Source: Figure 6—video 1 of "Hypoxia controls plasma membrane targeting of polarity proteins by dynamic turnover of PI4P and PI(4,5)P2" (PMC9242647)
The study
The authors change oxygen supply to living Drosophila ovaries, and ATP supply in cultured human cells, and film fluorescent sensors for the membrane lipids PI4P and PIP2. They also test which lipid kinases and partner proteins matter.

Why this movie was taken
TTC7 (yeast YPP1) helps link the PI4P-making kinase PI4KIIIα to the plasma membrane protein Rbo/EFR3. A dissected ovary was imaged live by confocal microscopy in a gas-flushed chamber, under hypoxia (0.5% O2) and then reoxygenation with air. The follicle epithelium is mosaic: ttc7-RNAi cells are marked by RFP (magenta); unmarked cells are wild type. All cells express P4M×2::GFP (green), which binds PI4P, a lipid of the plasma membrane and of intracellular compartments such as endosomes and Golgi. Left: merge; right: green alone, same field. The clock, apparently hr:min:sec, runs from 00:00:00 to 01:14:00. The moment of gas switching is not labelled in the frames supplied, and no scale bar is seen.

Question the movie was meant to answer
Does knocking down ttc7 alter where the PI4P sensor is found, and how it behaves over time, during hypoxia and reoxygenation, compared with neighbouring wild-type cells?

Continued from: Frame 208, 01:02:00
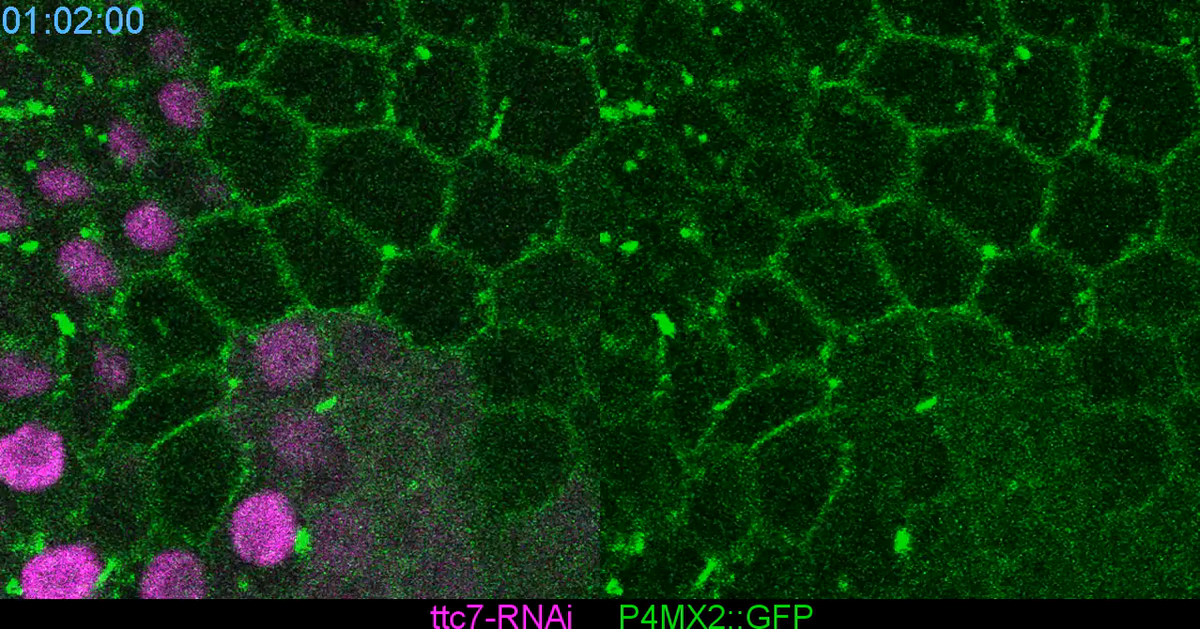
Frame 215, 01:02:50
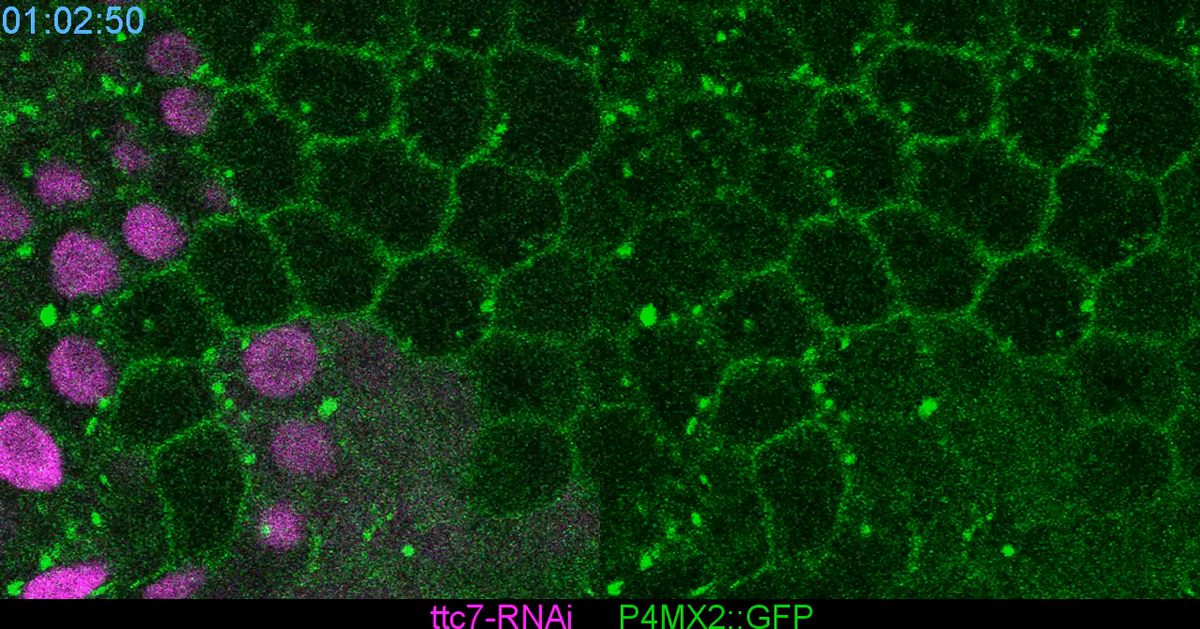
The epithelium relaxes within 10 seconds, holds still until 01:02:40, then is pulled out of plane again at 01:02:50, while PI4P recovery creeps forward. The flattened wild-type cell between the clones is a polygon again by 01:02:10, its interior dark and its outline intact, so its surface PI4P survived another squeeze.

In the second ttc7-RNAi clone, the middle nucleus near the recovered edge sharpens into an RFP disc over the steady frames as well as the last one, consistent with ATP-dependent import resuming. Faint mutual borders can be followed between the cells nearest the recovered edge, well below wild-type strength. The late wild-type cells beyond hold more complete outlines, though some sensor remains in their cytosol.

At 01:02:50 the bright nucleus again shrinks and scattered puncta reappear deeper in the clone, as at 01:01:30. This repeat supports a focal shift, but also suggests the puncta are real structures at another depth. The earlier description of deeper cells as simply diffuse may therefore apply only to the usual plane and miss some internal PI4P.

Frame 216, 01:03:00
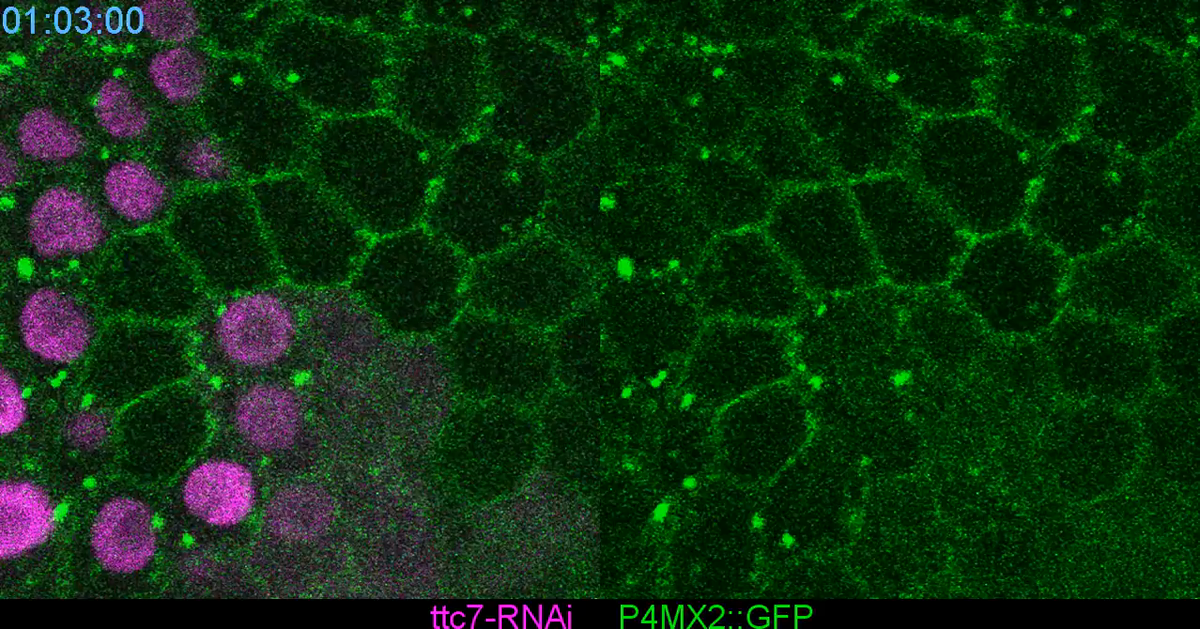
The epithelium relaxes again but does not return to its former place: by 01:03:00 the whole sheet has moved by about a third of a cell diameter and stays at a slightly different depth. The genotype difference in PI4P survives this change. In the second ttc7-RNAi clone, the shrunken nucleus is again a large RFP-filled disc, its dimmer neighbour reappears, and most scattered puncta in the deeper cells vanish. Such changes within 10 seconds fit a new plane of view rather than sudden import or PI4P turnover. The small nucleus now seen beside the last wild-type cell, and the sharper nuclei in the upper clone, probably have the same cause, so brightness and nuclear size should not be compared directly across this jump.

The last wild-type cell rounds up and its interior stays dark. Its P4M×2::GFP outline is clearest against its wild-type neighbour and faintest at the end facing ttc7-RNAi nuclei, consistent with reduced PI4P on the knockdown side, though membrane tilt could contribute.

Late wild-type cells keep their outlines, with no clear further recovery.

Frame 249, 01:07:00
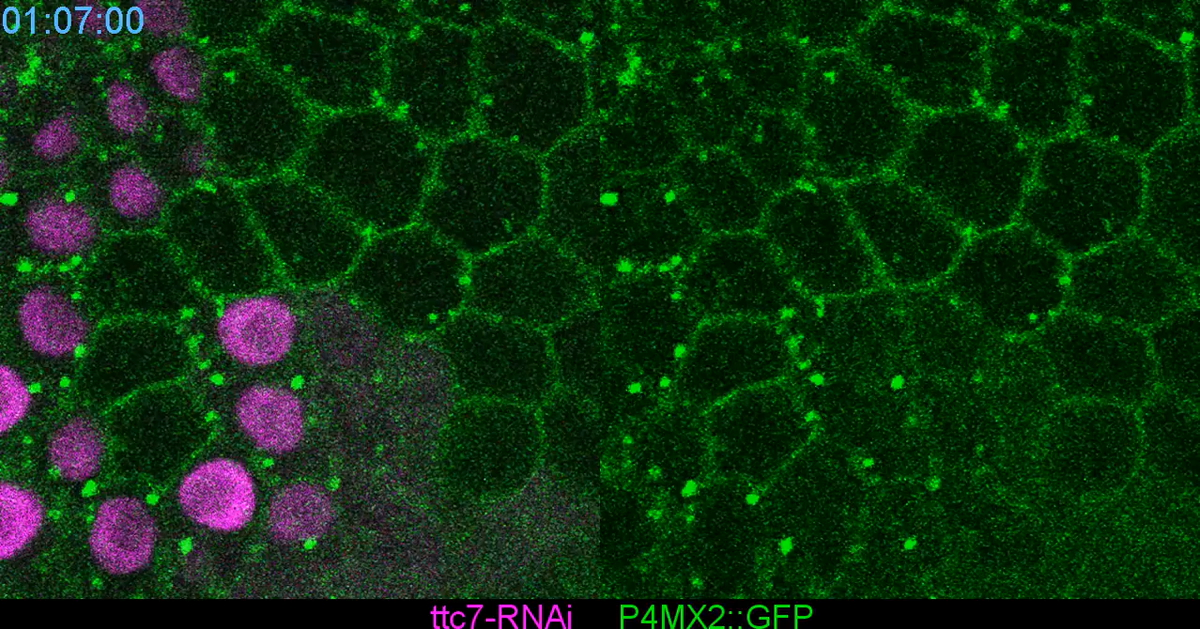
The late wild-type cells beyond the second clone now rebuild surface PI4P steadily. Their outlines strengthen from about 01:04 to 01:07 and their interiors grow darker, so membrane PI4P is probably still recapturing P4M×2::GFP as ATP returns. Their side facing the diffuse knockdown cells remains weakest.

In the second ttc7-RNAi clone, recovery favours internal sites but is not confined to them. Puncta persist around the RFP-filled nuclei, and from about 01:05 more are seen beside the dimmer nucleus deeper in the clone. That nucleus still holds RFP, consistent with resumed import. By about 01:06 faint mutual borders can be followed around several cells here and across the upper clone, well below wild-type strength. The deepest cells keep RFP in the cytoplasm and diffuse sensor, so ATP recovery has probably not reached them.

The tissue is squeezed twice more, at 01:03:50 and 01:05:20, when a knockdown nucleus near the wild-type strip is bent and recovers within about 10 seconds; wild-type outlines survive both. At 01:07:00 several upper-clone nuclei abruptly look smaller, probably another brief shift of plane rather than a change in RFP.

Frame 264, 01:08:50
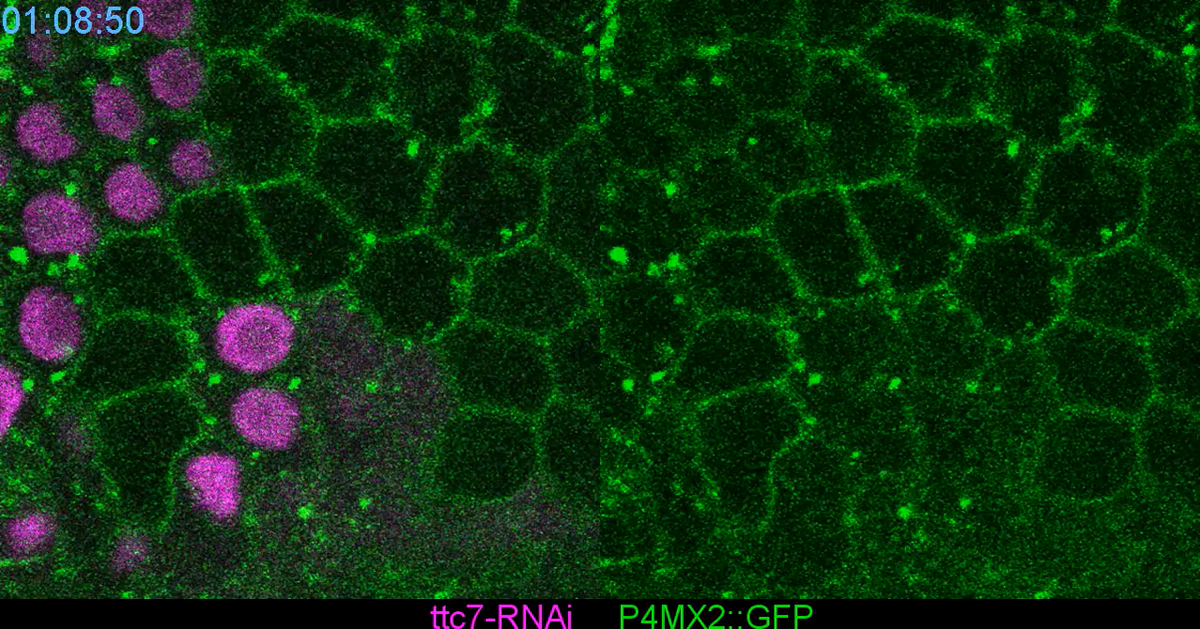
The epithelium settles again by 01:07:10, shifts briefly at 01:07:30, when one knockdown nucleus beside the wild-type strip shrinks, then holds near-steady through 01:08:40 and is pulled out of shape at 01:08:50. During the steady phase, the last wild-type cell between the clones regains a clearer outline and upper-clone nuclei look fuller again, so the earlier softening was probably a change of plane rather than PI4P loss. The ttc7-RNAi cells keep P4M×2::GFP on puncta around their RFP-filled nuclei, with only faint mutual borders. Their internal PI4P is thus sustained for minutes without surface PI4P reaching the wild-type level, which further supports a targeting defect.

The late wild-type cells beyond the second clone keep their outlines and dark interiors, while the deepest knockdown cells remain diffuse with cytoplasmic RFP.

At 01:08:50 the last wild-type cell stretches into a teardrop as nearby knockdown nuclei shrink or almost vanish, consistent with another muscle-sheath contraction shifting the plane. Its P4M×2::GFP outline remains traceable along its stretched flank, so its surface PI4P persists; the missing nuclei and puncta do not indicate RFP export or PI4P loss.

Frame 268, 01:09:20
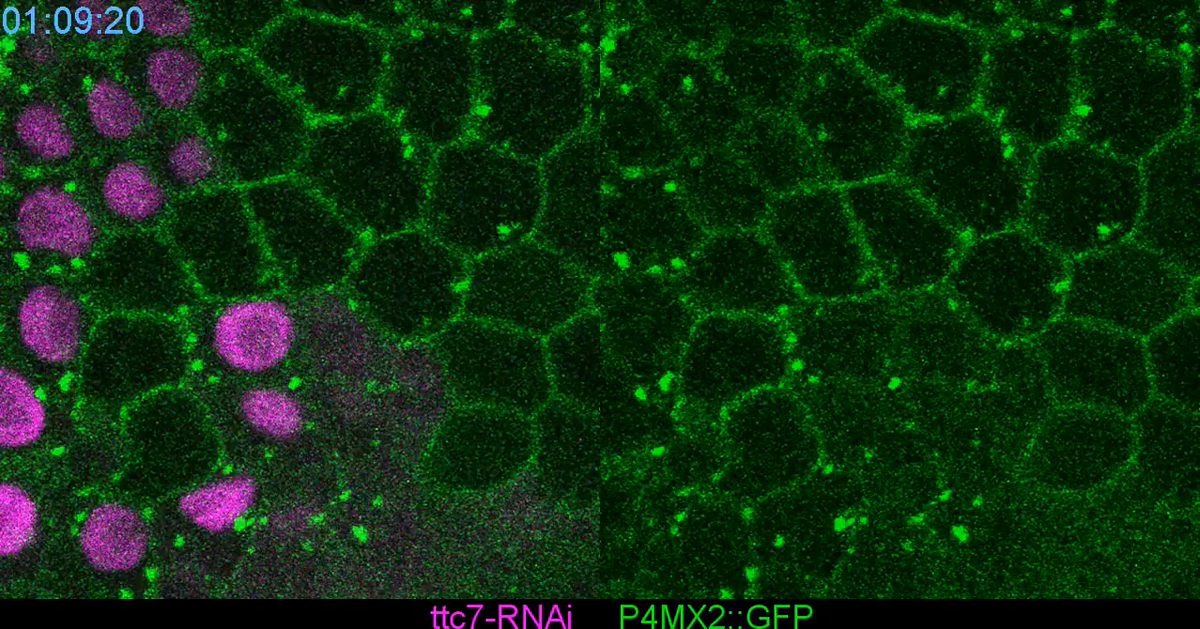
The epithelium relaxes by 01:09:00, holds through 01:09:10 and is squeezed again at 01:09:20, while the PI4P pattern barely advances. The last wild-type cell between the clones goes from teardrop to polygon, then to a compact, rounded shape. Its P4M×2::GFP outline and dark interior survive both deformations, so its surface PI4P is stable. The return of the movement after 30 seconds, when earlier gaps ranged from half a minute to about two minutes, fits the irregular bursts known for the fly ovariole sheath (PMC1526757), though the muscle itself is not visible and frames 10 seconds apart could miss short contractions.

On relaxation, the ttc7-RNAi nuclei return as full RFP discs, including the dimmer one deeper in the second clone, so import there was not lost. A short, faint line beside that nucleus lasts through both steady frames, possibly surface PI4P on a mutual border, but far weaker than wild-type outlines. With the new squeeze, the nearby nuclei flatten or fade and more puncta appear deeper in the clone, again probably from a shifted focal plane. The deepest knockdown cells otherwise keep diffuse sensor and cytoplasmic RFP.

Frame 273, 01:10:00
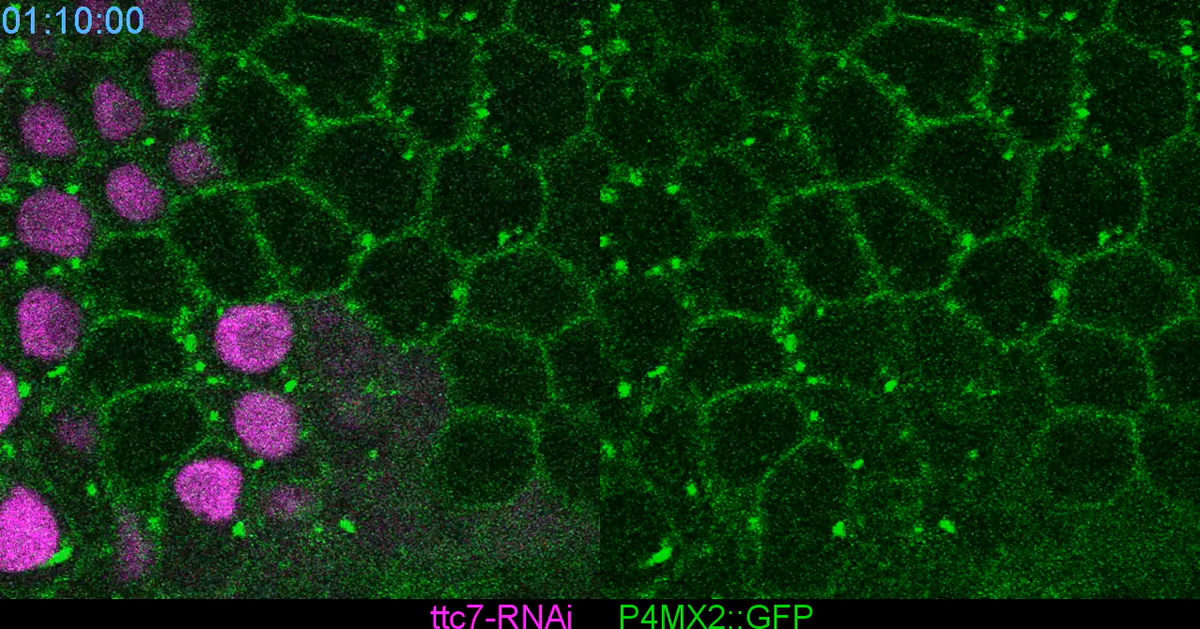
The epithelium relaxes by 01:09:30, holds still through 01:09:50 and is pulled out of shape again at 01:10:00, with little net advance in PI4P recovery. The last wild-type cell between the clones regains its polygon, then stretches at its far end. Its P4M×2::GFP outline, now clear along the flank beside a ttc7-RNAi nucleus, and its dark interior show that surface PI4P again survives. The gap between squeezes is 40 seconds after one of 30, so the presumed muscle-sheath contractions recur without a strict rhythm.

In the second clone, the flattened nucleus and its dimmer neighbour return as full RFP discs, then shrink with the new pull, again fitting a shifted plane. A still fainter nuclear profile deeper in the clone is glimpsed while the tissue is steady, possibly the next cell resuming import. Puncta remain the main PI4P sites among these cells, while the deepest region stays diffuse. Late wild-type cells keep their outlines.

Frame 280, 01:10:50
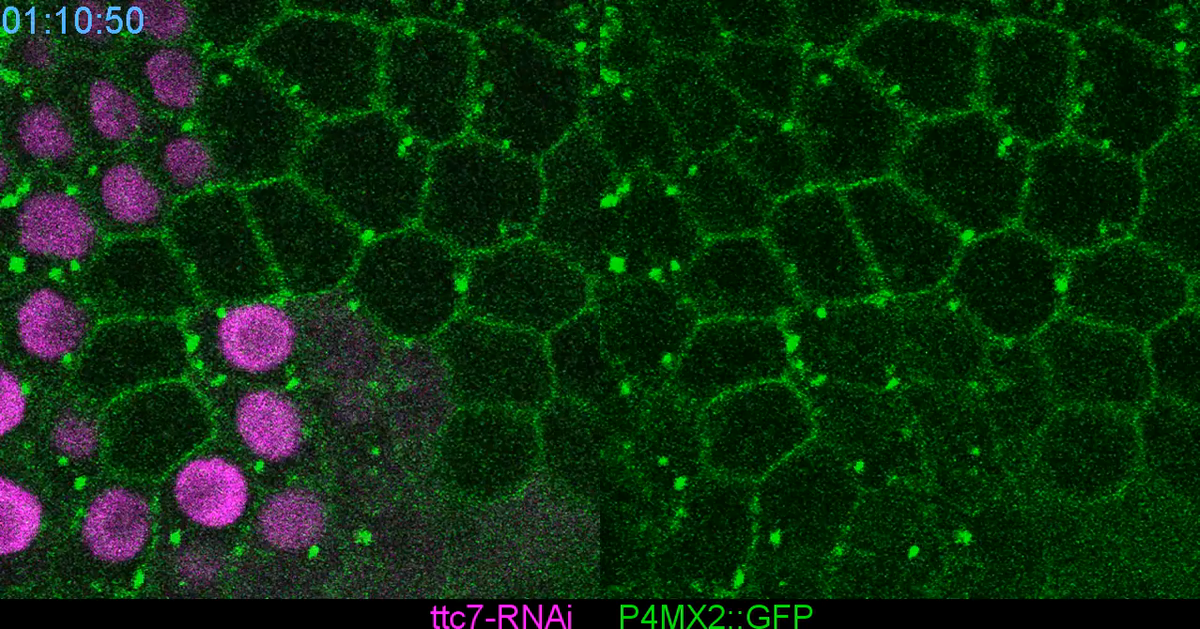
The epithelium relaxes by 01:10:10 and then stays quiet through 01:10:50, so the presumed muscle-sheath contractions pause at least briefly and recovery can be read in one nearly constant plane. The last wild-type cell between the clones returns to a rounded polygon, and its P4M×2::GFP outline becomes more continuous along the side facing the second ttc7-RNAi clone by 01:10:40–01:10:50. Its surface PI4P is secure, though part of this gain may come from better focus.

The knockdown nuclei return as full RFP discs, and the very faint profile deeper in the clone persists through the steady frames. That supports another cell resuming import, consistent with returning ATP.

With the sheet still, the surface PI4P of knockdown cells is easier to judge. Faint mutual borders run around most upper-clone cells and between several cells of the second clone, at roughly half the wild-type contrast or less, while puncta remain the brightest sites. The upper-clone value is close to what these cells had at time zero. Some surface PI4P is therefore made without normal TTC7, perhaps through residual TTC7 or less efficient kinase targeting. The deepest cells remain diffuse.

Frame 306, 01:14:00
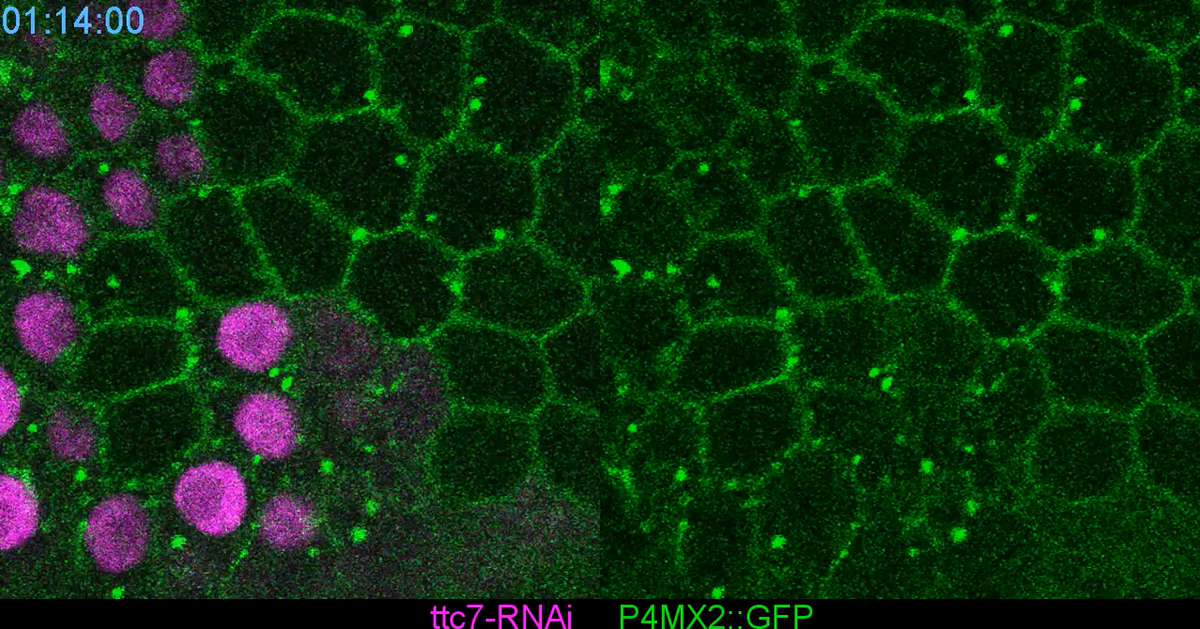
The ttc7-RNAi cells end the movie still favouring internal PI4P over surface PI4P, while wild-type cells hold recovered outlines around dark interiors. No large squeeze occurs in these last minutes. Recovery creeps deeper into the second clone: more puncta dot its inner cells by 01:14:00, faint mutual borders can be followed between several of its cells, and faint RFP concentrations suggest import is beginning there. The late wild-type cells now have outlines nearly as strong as other wild-type cells.

The very faint nucleus I took as resuming import strengthens at 01:12:50 but is gone by the last frames; with its neighbour shrinking too, focal drift is likely, so its import remains unproven. Drift may also soften the last wild-type cell between the clones.

Overall, the upper-clone cells have returned to much the same state they had at time zero, with many puncta and mutual borders at about half the wild-type contrast. TTC7 thus appears to set how much PI4P the plasma membrane holds and how long it lasts in hypoxia, presumably by positioning PI4KIIIα; internal PI4P recovers without normal TTC7 levels. A region at the deepest edge of the second clone remains diffuse. It lacked nuclear RFP even at time zero, so its incomplete recovery cannot be read as an effect of ttc7 alone.

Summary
Follicle cells keep PI4P at the plasma membrane through continued, ATP-dependent synthesis by PI4KIIIα, against phosphatases and conversion to PIP2. At 00:00, P4M×2::GFP outlines wild-type cells, while ttc7-RNAi cells show puncta and mutual borders of about half the contrast. By 7–8 min, knockdown puncta nearly vanish and borders strengthen in both genotypes, most in knockdown cells, probably because internal PI4P falls first and frees sensor for the surface. Knockdown borders then halve by about 16 min and are mostly gone by 22 min. Wild-type borders weaken clearly from about 22 min, halve at about 29 min and are mostly lost by 42–44 min, leaving sensor in the cytosol.

Air probably returns at about 44:00. From about 48:20, wild-type cells rebuild surface PI4P one by one. Upper-clone knockdown cells first regain faint borders at about 50–51 min, then fill with puncta by 52 min. The second clone and the wild-type cells beyond it follow from about 55–59 min. From 56:00 to 01:10:00 brief squeezes deform the sheet without erasing wild-type outlines, and at 01:03:00 the field shifts for good. By 01:14:00 wild-type outlines are restored, upper-clone cells have returned to roughly their starting pattern, and the deepest knockdown region is still diffuse.

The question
Yes: ttc7 knockdown changes where the sensor is found and how long it stays at the surface. Knockdown cells favour puncta at 00:00:00, lose half their surface signal about 13 min before wild-type cells (16 versus 29 min), and recover puncta with only weak borders (00:52:30, 01:02:00, 01:14:00). Whether knockdown delays recovery is less clear: recovery spreads through the sheet as a wave, and upper-clone cells recover ahead of many wild-type cells. What knockdown clearly changes is the place and final level, close to the cells' own weak baseline. The movie answers only partly for mechanism. Reduced synthesis, faster consumption and competition from internal sites remain possible, and PI4KIIIα is not seen. Clone-edge borders are shared with wild-type cells. Uneven recovery, changes of plane, a single field and unlabelled gas switching limit exact timing.

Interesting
1. The deepest knockdown cells lack nuclear RFP at 00:00, include the region that becomes diffuse first (by 8 min), and are among the last to recover; part is still diffuse at 01:14:00. Poor local oxygen could explain this without TTC7, although TTC7 loss might also delay energy recovery. Low confidence. Test with an ATP sensor across many mosaics, including control-RNAi clones.

2. Knockdown borders strengthen early in hypoxia as puncta disappear, and reappear faintly at 50–51 min before puncta take over. Internal PI4P may normally compete for sensor, or PIP2 breakdown may add surface PI4P early in hypoxia. The shifts are fairly certain; their cause is not. Image PIP2 and PI4P sensors together, use a Golgi marker, and inhibit Golgi PI4 kinases or PIP2 phosphatases.

3. Wild-type cells recover individually, most within a minute or two, suggesting an ATP threshold at which synthesis overtakes phosphatases. The staggered timing is clear; the threshold is a guess. Measure ATP and PI4P in the same cells while raising oxygen stepwise, and see whether reducing PI4KIIIα shifts the ATP level at recovery.

